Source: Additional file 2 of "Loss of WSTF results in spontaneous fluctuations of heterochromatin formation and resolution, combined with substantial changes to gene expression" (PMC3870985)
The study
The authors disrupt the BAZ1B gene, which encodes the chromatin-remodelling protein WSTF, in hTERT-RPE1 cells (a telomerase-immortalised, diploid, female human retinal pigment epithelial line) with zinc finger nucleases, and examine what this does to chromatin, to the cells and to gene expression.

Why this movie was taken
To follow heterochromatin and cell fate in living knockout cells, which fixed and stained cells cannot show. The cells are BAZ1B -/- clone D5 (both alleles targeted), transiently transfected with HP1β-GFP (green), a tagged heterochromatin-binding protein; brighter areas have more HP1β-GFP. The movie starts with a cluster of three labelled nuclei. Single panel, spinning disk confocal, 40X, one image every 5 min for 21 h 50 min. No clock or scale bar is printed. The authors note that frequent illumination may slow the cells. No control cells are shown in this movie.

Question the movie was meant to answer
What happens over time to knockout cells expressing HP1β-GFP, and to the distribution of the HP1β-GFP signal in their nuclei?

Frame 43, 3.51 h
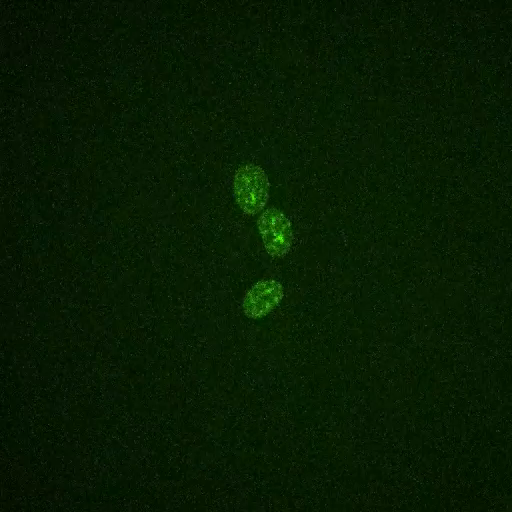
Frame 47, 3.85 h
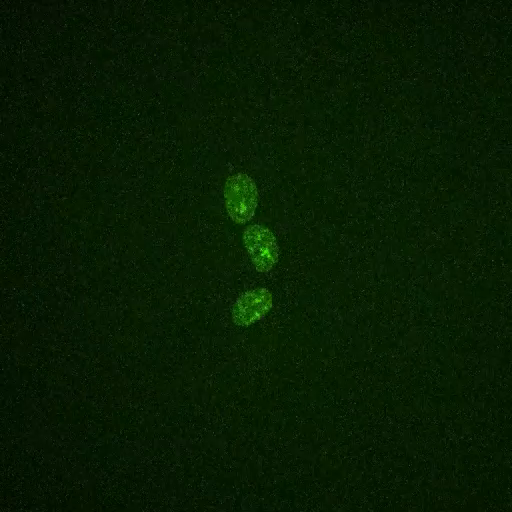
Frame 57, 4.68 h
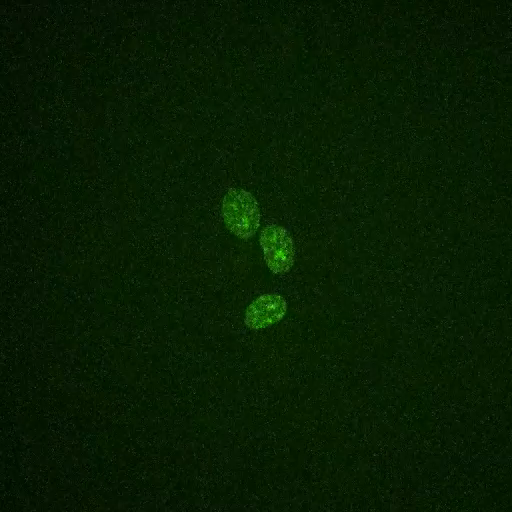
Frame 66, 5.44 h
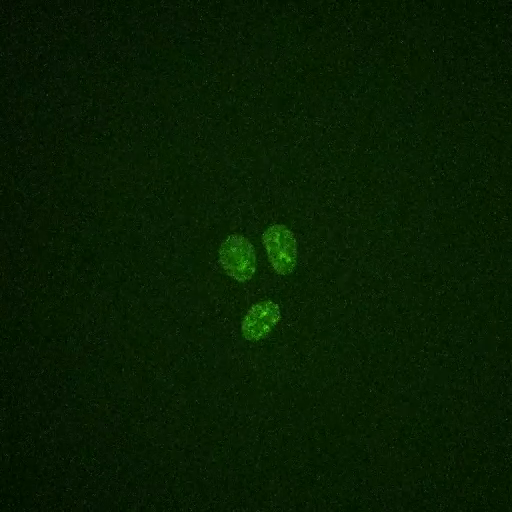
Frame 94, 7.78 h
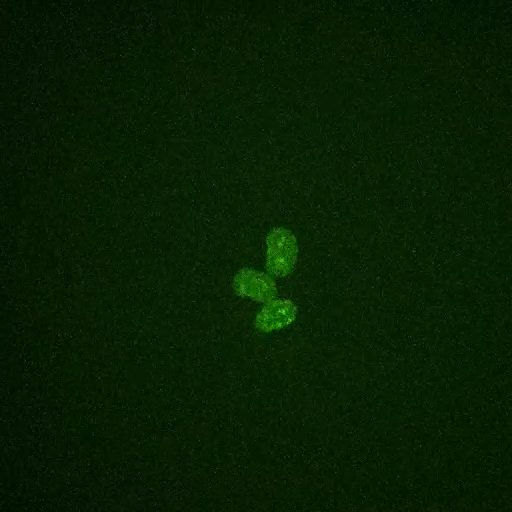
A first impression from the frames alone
The nucleus that loses its strong HP1β-GFP foci most completely is the only one that divides, about 12 h later. In the frames, a strong elongated focus fades from about 2 h to near uniformity by 6.3 h (notes: 2.4 to 1.4 times nucleoplasm). Signal stays nuclear and total signal is nearly constant; the same cell enters mitosis at about 18 h. Bleaching or global defocus would not spare the oval nucleus. The inference is that heterochromatin clustering in knockout cells is reversible, and that its dissolution may license, or simply mark, passage through S or G2. The lag of about 12 h would fit dissolution near S phase better than at mitotic entry. This is one cell, one optical section and no control.

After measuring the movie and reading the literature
Nuclear spots faded in two cells; one divided
Bright spots of a heterochromatin protein faded in two of three neighbouring knockout nuclei over the same few hours; one of these two divided about 13 hours later and the other did not, and the only other division filmed did not show that delay.

What cannot be tested comes first: there is one optical section, no S-phase marker, no live control, and two divisions in three movies. The one available repeat went against the proposed timing.

Three BAZ1B-null nuclei carry HP1beta-GFP. The upper one (A) and the lobed one (B) begin with strong foci; the oval one (C) has finer, steady foci.

The observation holds. Between about 2 and 7 h A's brightest pixels fall from 2.75 to 1.6 times the nuclear median, with total signal nearly kept; frames in which A touches no neighbour agree, 2.77 to 1.64. The focus dims where it sits. A is the only nucleus of three to divide, breaking down at about 18.0 h, some 13 h after half-fade. It is not uniform all that time: weak foci, close to C's level, return and vanish within the last 15 minutes.

The first reader underplays B. Its foci lose 52% of their excess brightness against A's 66%, with half-times within half an hour of each other, then partly recover. B does not divide in the next 17 h. So 1 of 2 faded nuclei divided, and 'most completely' is a difference of degree.

The synchrony suggests a shared cause. Bleaching and plain blur fit poorly, but a shift in focal plane or nuclear height is open: background and nucleoplasm rise in all nuclei in the same window. A's later contrast follows its area, yet A then touched a neighbour in every frame, so that evidence is weak.

In S3 the dividing nucleus keeps its foci until about 4 h before breakdown. That resembles ordinary HP1 release at mitotic entry (PMC5852645), not a 12 h lag. Some counts favour a looser link: both dividing nuclei had lost their foci by breakdown, while S4's increasingly focal nucleus (about 62 h) and S3's contrast-keeping daughter (about 33 h) never divided. Four nuclei under prolonged illumination, compared after the fact, cannot establish it.

The source paper already says blocks form and resolve spontaneously, occur in G1, S and G2, and resolve just before mitosis. It does not mention the early loss in A or the parallel loss in B. Its legend calls the dividing cell block-containing; in this section, A had lost its strong foci about 11 h before it divided. That is a small qualification, not a mechanism.

Verdict: the fade is real in the images, reversibility is already published, licensing of division is not supported, and a link with S phase is possible but untested.

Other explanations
1. Focal-plane or nuclear-height change, about 22%. For: A-B synchrony; background (26 to 30) and nucleoplasm rise in all three nuclei in the window; A rotates about 60-90 degrees. A's later contrast follows projected area (rho 0.77 smoothed, 0.70 unsmoothed), but A touched a neighbour in all those frames, so segmentation error could make this; no touch-free frames exist to test it. Against: C keeps its foci; edge measure only 0.21 to 0.18, where a 2D blur giving the same contrast predicts 0.09. Blur does not model a z-shift, so one plane cannot exclude this.
2. S-phase entry in A, about 17%. For: 12-13 h suits S plus G2 (established knowledge, not measured). Against: B faded without dividing in the next 17 h (a slower or arrested B is possible); S3 lost foci only in the last 4 h; blocks occur in PCNA-positive nuclei.
3. Dissolution licenses division, about 4%. For: both dividing nuclei had lost foci. Against: B; S3 kept foci until the last hours; ordinary release of HP1 at mitotic entry explains late loss.
4. Bleaching, about 2%: total signal falls mainly in the first 2 h, before the fade, and C is spared.
A's elongated focus may be the inactive X, which the authors say HP1beta-GFP marks; no Xi marker here.

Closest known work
Nearest: PMC3870985 (source, opened): already reports reversible resolution and resolution just before mitosis. Left as new: only the per-nucleus timing in this movie, i.e. early loss of strong foci in 2 of 3 nuclei, one dividing ~13 h later.
PMC5852645 (opened, passages): H3S10 phosphorylation starts in HP1 foci in G2 and is proposed to release HP1 at mitotic entry; fits the final loss (S3; A at f214-215), not a 13 h lag. HP1alpha, other cells.
PMC3498190 (opened, passages): WSTF joins the inactive X in late S in RPE1; bears on the S-phase rival, but fixed cells, and WSTF rather than loss of HP1 foci.
PMC7163299 (search opening only, not opened): mouse foci toggle between compaction states; no link to division in the opening.

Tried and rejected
2D blur as the cause: predicts much softer edges. Bleaching: signal and C argue against. Rotation within the plane: the focus dims in place after registration, which is less reliable after about f90 (first attempt, a check, gave no output). Contrast-area link in A: found, but not usable as independent evidence, since no touch-free frames exist after f80. Missed divisions in S3/S4: dense tracking found none in the S4 left nucleus or S3 bright daughter; other dim nuclei there were not tracked. Seven searches found no report of HP1 foci lost ~12 h before division; the search covers titles and abstracts only. z-movement could not be tested.

